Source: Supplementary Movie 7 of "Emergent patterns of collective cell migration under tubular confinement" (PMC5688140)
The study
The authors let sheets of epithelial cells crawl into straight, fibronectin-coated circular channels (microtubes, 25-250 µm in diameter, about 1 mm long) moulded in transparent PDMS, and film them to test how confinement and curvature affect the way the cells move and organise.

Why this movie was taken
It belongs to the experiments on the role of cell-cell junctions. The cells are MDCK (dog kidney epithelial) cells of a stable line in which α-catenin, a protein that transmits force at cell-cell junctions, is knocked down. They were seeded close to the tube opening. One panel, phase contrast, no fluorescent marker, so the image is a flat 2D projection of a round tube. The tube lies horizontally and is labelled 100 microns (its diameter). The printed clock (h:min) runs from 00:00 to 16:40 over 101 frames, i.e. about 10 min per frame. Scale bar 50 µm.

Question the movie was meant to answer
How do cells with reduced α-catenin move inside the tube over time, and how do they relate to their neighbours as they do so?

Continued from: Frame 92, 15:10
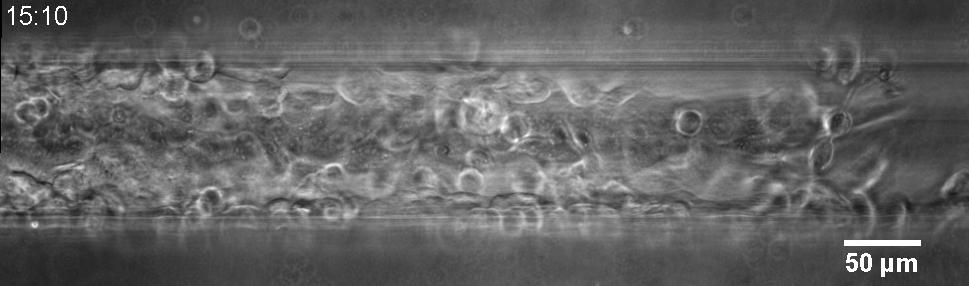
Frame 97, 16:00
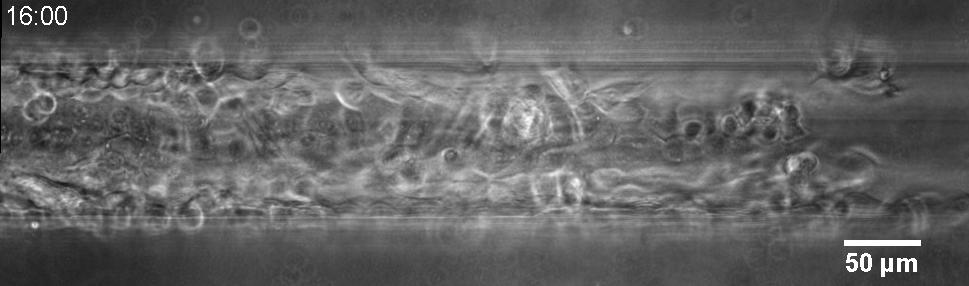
The front's weak transverse links fail, and its cells lose spreading in place of advancing. By 15:20 the chain has shortened into a rounded body on a cone-shaped foot near the flank, and by 15:30 rounded bodies also gather on the midline. Released wall adhesions probably let contractile tension draw these cells together, about 20 µm behind the former chain. Their clustering suggests contact can persist without coordinated traction. The blurred strand outlasts the chain: it is still drawn out at 15:20, then shortens toward the debris-side wall and is lost by about 15:50. The flank leader tilts into the lumen at 15:20, returns as a dome, then flattens, so its advance remains uncertain. Just inside it, an out-of-focus body widens into a ring from 15:30, probably a loosely held cell.

The isolated round cell behind this cluster becomes two-lobed at 15:30-15:40, probably dividing, but overlap hides the daughters by 15:50.

Mid-sheet, a round cell on one flank flattens by 15:20. By 15:30, arched edges meet at a point there, fitting re-adhesion under tension. The large body hardly moves until 15:40, then advances about 25 µm, while cells behind it tilt and stretch across the tube. Its neighbouring round cell is lost in overlap.

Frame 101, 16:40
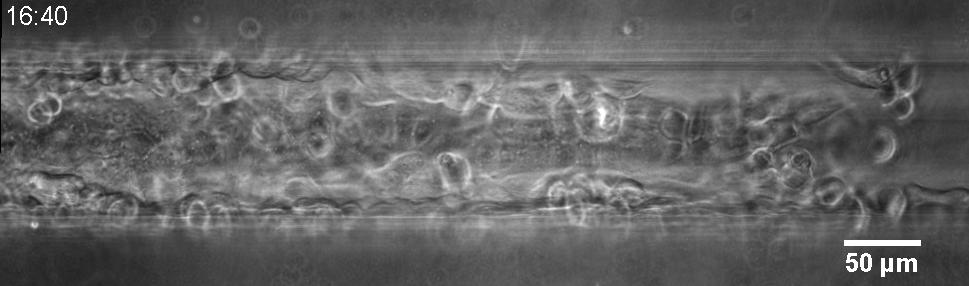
Single cells still move along the tube while their neighbours reorganise on their own, so the movie ends without a coherent front. The midline cluster loosens after 16:10. From 16:20 a narrow process points forward from it and rounded cells lie toward the flank, so some cells regain wall adhesion while others lose it or detach. About 50 µm ahead, an out-of-focus round cell sharpens into a crescent from 16:10 and moves only about 10 µm; it probably is the blurred ring that hovered nearby, so it hangs loosely rather than crawling ahead. A low flank process still extends past the edge of view, and two round bodies stand out beside the wall debris in the last frame, too late to tell division from arrival.

The large body travels about 50 µm forward at a fairly steady pace, unlike its earlier jerks, passing strands that stay near the side wall. It is probably carried or drifting past them.

On the opposite flank, a rounded cell becomes lobed by 16:20, and a broad, low dome occupies its place by 16:40, probably blebbing then re-spreading. More mid-sheet cells round up. Cells with weak α-catenin coupling thus keep moving and keep touching, but this front does not turn that into steady joint advance.

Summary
MDCK cells advance by gripping fibronectin through integrins, pushing out lamellipodia and contracting with actomyosin. α-catenin normally passes pull between neighbours and supports cell-cell coordination in migrating MDCK sheets (PMC11744050); here it is knocked down. The cells still colonised the tube. From 00:00 the farthest attached tip gained roughly 50 µm by 05:00, 90 µm by 09:20 and 125 µm by 12:50, and a flank process reached the edge of the field by 14:40. This averages about 10 µm/h, but in bursts. Protrusions reached out and were lost (00:10-00:40, 02:00-02:30), a leader collapsed (08:00-08:10), and leadership switched flanks (05:00, 09:00-09:20). The front became spindly cells, some crossing the tube (11:10-13:30), then a loose chain that broke up (15:10-15:30). One leader rounded up at about 02:30 and stood apart from 03:10.

Behind the front, cells repeatedly rounded and re-spread. Several divided or probably did: a pair separated at 01:10, and a doublet at 05:20 flattened by 06:00. The sheet's texture drifted forward at only about 2-3 µm/h, with nearly as many backward as forward steps. Adhesion, protrusion and contractility therefore persisted, while little of the movement added up.

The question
The movie answers this partly. Cells with reduced α-catenin move forward intermittently, with reversals, changing leaders and sideways turns, and single cells or small groups leave the front. They are not fully independent: displacements along the tube over 10 minutes are still correlated between patches about 16-30 µm apart (0.30 and 0.14, near 0.02 for mismatched times) and no longer at about 60 µm. The nearest value partly reflects single cells, but doublets persist for hours and curved processes span cells at 12:50. This fits weakened rather than lost collectivity.

The paper's unmodified MDCK tubes help to separate causes. There too the front is ragged, flanks take turns to lead, concave edges form and cells round up, so these features alone do not show a junction defect. In the one comparable phase movie the sheet stays a tight, continuous front, drifts forward at about 7 µm/h and its farthest edge gains about 15 µm/h. The correlation range was not clearly different. The likeliest effects of the knockdown are thus a front that breaks into separate cells and poor net forward drift, but one tube of each kind, different sampling and a flat projection leave this unproven.

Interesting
1. The large granular body was pulled or carried back early, then moved more than 150 µm forward between 12:50 and 16:40, outpacing the front. It may be a dying cell or aggregate carried by neighbours or drifting in lumen flow. I am fairly sure of the motion, less of its identity throughout and its cause. Test with viability dye, tracer beads and confocal stacks.

2. Front cells spread across the tube (11:10-12:50). Weak coupling may let curvature or stress fibres orient cells more than their neighbours do. I am moderately sure of the orientation, unsure of the cause. Test by comparing control and rescued cells across diameters with actin and adhesion labels.

3. Rounded cells recur, often without resolved division, and one travels about 80 µm between 08:50 and 11:00 while still round. Weak junctions might slow re-spreading or promote detachment, but rounded cells also appear in the unmodified tube. I am sure of the rounding, unsure whether it is excessive. Test with H2B and caspase reporters, timing mitosis, death and re-spreading against controls.

